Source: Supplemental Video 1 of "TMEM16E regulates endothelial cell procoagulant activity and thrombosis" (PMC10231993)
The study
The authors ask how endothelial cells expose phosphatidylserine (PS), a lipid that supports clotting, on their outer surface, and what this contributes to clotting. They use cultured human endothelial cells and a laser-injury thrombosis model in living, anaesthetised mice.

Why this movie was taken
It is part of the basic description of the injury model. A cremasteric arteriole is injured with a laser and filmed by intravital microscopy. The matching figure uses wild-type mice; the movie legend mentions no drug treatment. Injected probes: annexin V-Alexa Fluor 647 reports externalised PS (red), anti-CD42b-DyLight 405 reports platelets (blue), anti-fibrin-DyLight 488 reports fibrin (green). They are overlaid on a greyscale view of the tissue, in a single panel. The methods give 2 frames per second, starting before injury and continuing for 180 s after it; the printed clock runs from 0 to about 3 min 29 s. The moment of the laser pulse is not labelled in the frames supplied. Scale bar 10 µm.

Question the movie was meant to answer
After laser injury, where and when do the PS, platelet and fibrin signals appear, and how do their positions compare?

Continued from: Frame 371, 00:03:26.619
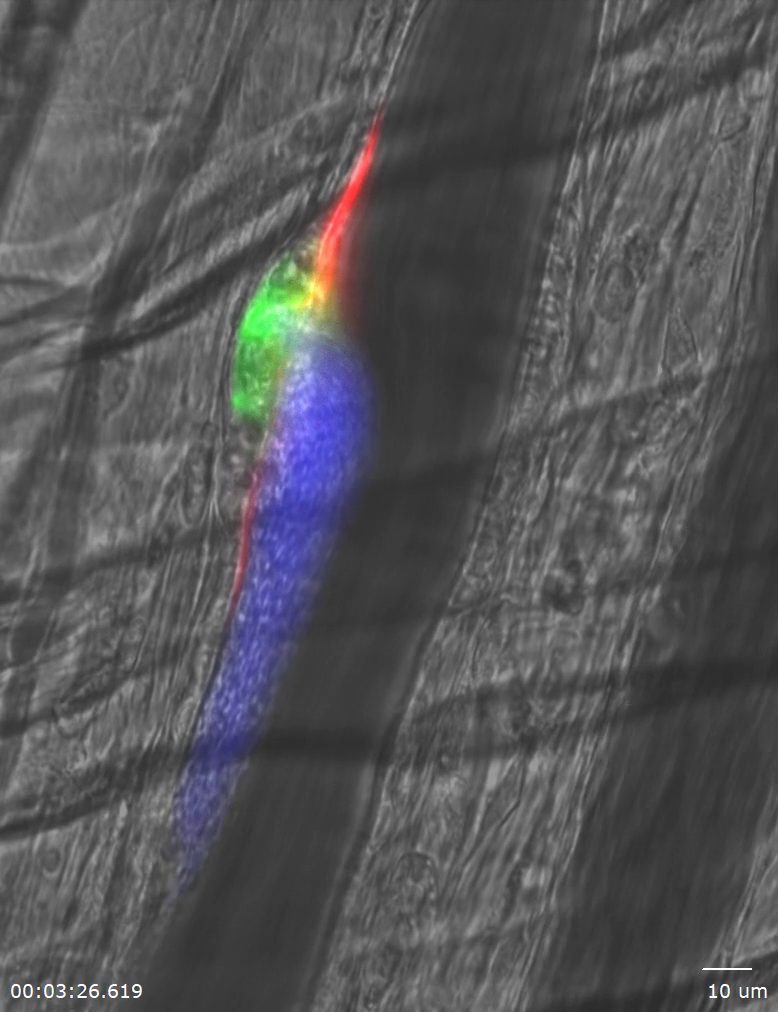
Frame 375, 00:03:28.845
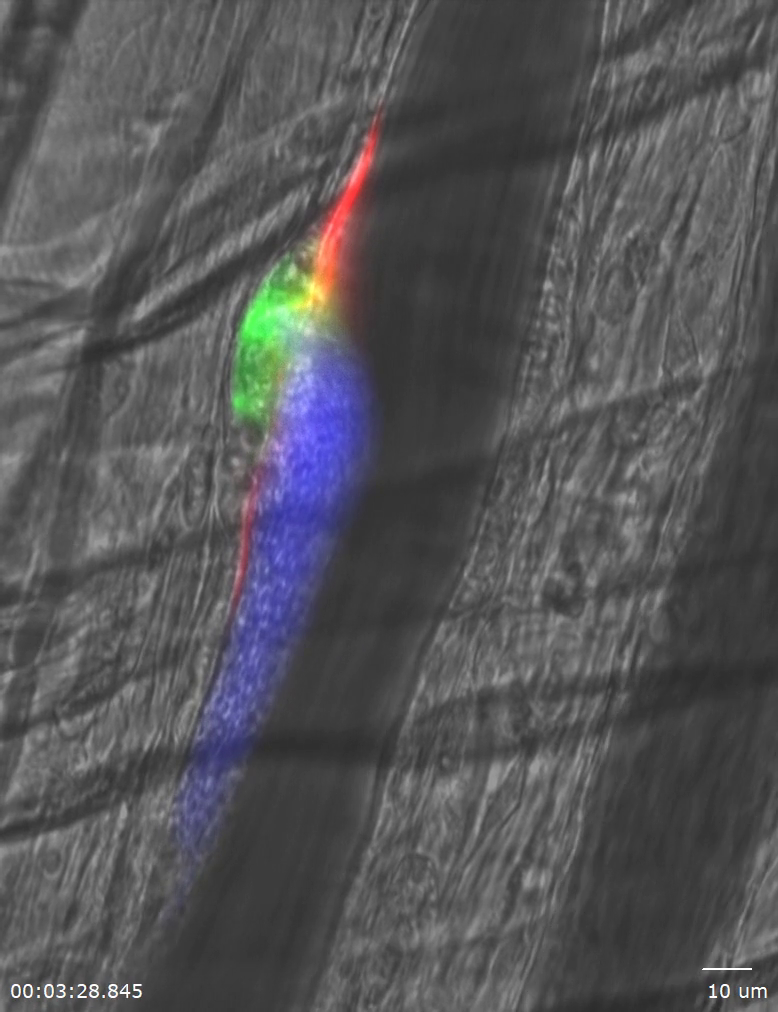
The thrombus shows no resolvable change over these last 2.2 s. The platelet plug still holds its base at the wound, and at its recent creep of about 0.5 µm per second the tail would advance only about 1 µm, too little to separate from small tissue movement. No embolus leaves, and blood still streams past in the open channel.

The movie therefore ends with three zones at one injury. Annexin V marks PS along the luminal wall on both sides of the wound, fibrin stays in the damaged pocket, meeting PS at its upstream edge, and CD42b-marked platelets extend downstream, mostly without detectable PS or fibrin. Platelets appeared first, then fibrin, then annexin V, within about 4 s, but differences in probe binding and sensitivity make that order weak evidence for cause. The lasting separation is stronger evidence: it fits injured endothelium supplying most of the detectable PS and supporting local thrombin generation, although neither cell identity nor PS dependence is tested here.

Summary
An arteriole's endothelium normally keeps blood fluid; here its injured wall both recruits platelets and supports fibrin formation. The laser damaged one side of the wall between about 3.3 and 4.3 s. A brief flash in the fibrin channel was gone by 6.0 s, and the companion movie shows the same at its pulse, so it was probably an artefact. CD42b-marked platelets were present by 6.5 s, lasting fibrin by about 9 s and annexin V by about 10.4 s.

Platelets kept turning over. A first mass was swept away by 9.3 s, a second left at about 17 s, and a third slid downstream from about 52 s and embolised by 57.6 s. A fourth plug grew until about 109 s, then was drawn into a long downstream tail, losing height and CD42b signal but staying attached to the end. Drag was probably breaking platelet contacts while local agonists recruited replacements. Fibrin and annexin V stayed at the wall throughout, and PS continued to brighten and spread there. This is consistent with injured endothelium exposing PS that supports local thrombin generation, though that link was not tested.

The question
The movie answers "where" clearly for this vessel and "when" only partly. Annexin V lines the luminal wall upstream and downstream of the wound. Fibrin fills the damaged pocket, mostly outside that line and overlapping it at the upstream edge. Platelets form a dome on the lumen side and a downstream tail, mostly annexin V-negative (52.1, 81.9, 137.8 and 208.8 s). The platelet-free gaps near 19.9 and 57.6 s show that PS and fibrin signals do not depend on the platelet mass remaining. The companion eptifibatide movie agrees: annexin V lines the wall and fibrin fills the pocket although only specks of CD42b are seen.

All three appear within about 4 s (6.5–10.4 s), but the pulse is unmarked and probe sensitivities differ, so true order is uncertain. In the companion movie annexin V is detected well before fibrin, so the order is not fixed. Without an endothelial marker, the PS source remains inferred; in other intravital work platelets expose PS in the thrombus centre (PMC3562181), so a thin layer of wall-bound platelets cannot be excluded.

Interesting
1. The arteriole constricts well away from the plug, then partly reopens. About 60 µm upstream, the lumen falls from roughly 40 to 22 µm between 8 and 22 s, stays near that until about 90 s and recovers to about 30 µm. The companion vessel also narrows by about a third without a platelet mass, so a direct or conducted response to injury is likelier than thromboxane from aggregated platelets. Confidence is high for the narrowing and moderate for its cause. Diameter tracking with thromboxane-receptor or gap-junction blockade would test it.

2. The PS zone grows slowly. Its upstream tip advances roughly 10 µm against flow between 52 and 209 s, and the downstream streak more than doubles in brightness between 73 and 122 s. PS exposure may spread along or between endothelial cells. Confidence is moderate, since slow probe binding and the focus shift near 62 s contribute. Endothelial labelling with calcium imaging would help.

3. Fibrin hardly enters the platelet plugs, yet three embolise and the fourth holds. Anchorage may depend on platelet activation or packing, but invisible fibrin at the base could matter: in another laser-injury study, thrombin inhibition by hirudin made thrombi unstable (PMC6899896). Confidence is high for the pattern and low for the cause. Thrombin inhibition and P-selectin imaging across many injuries could test it.

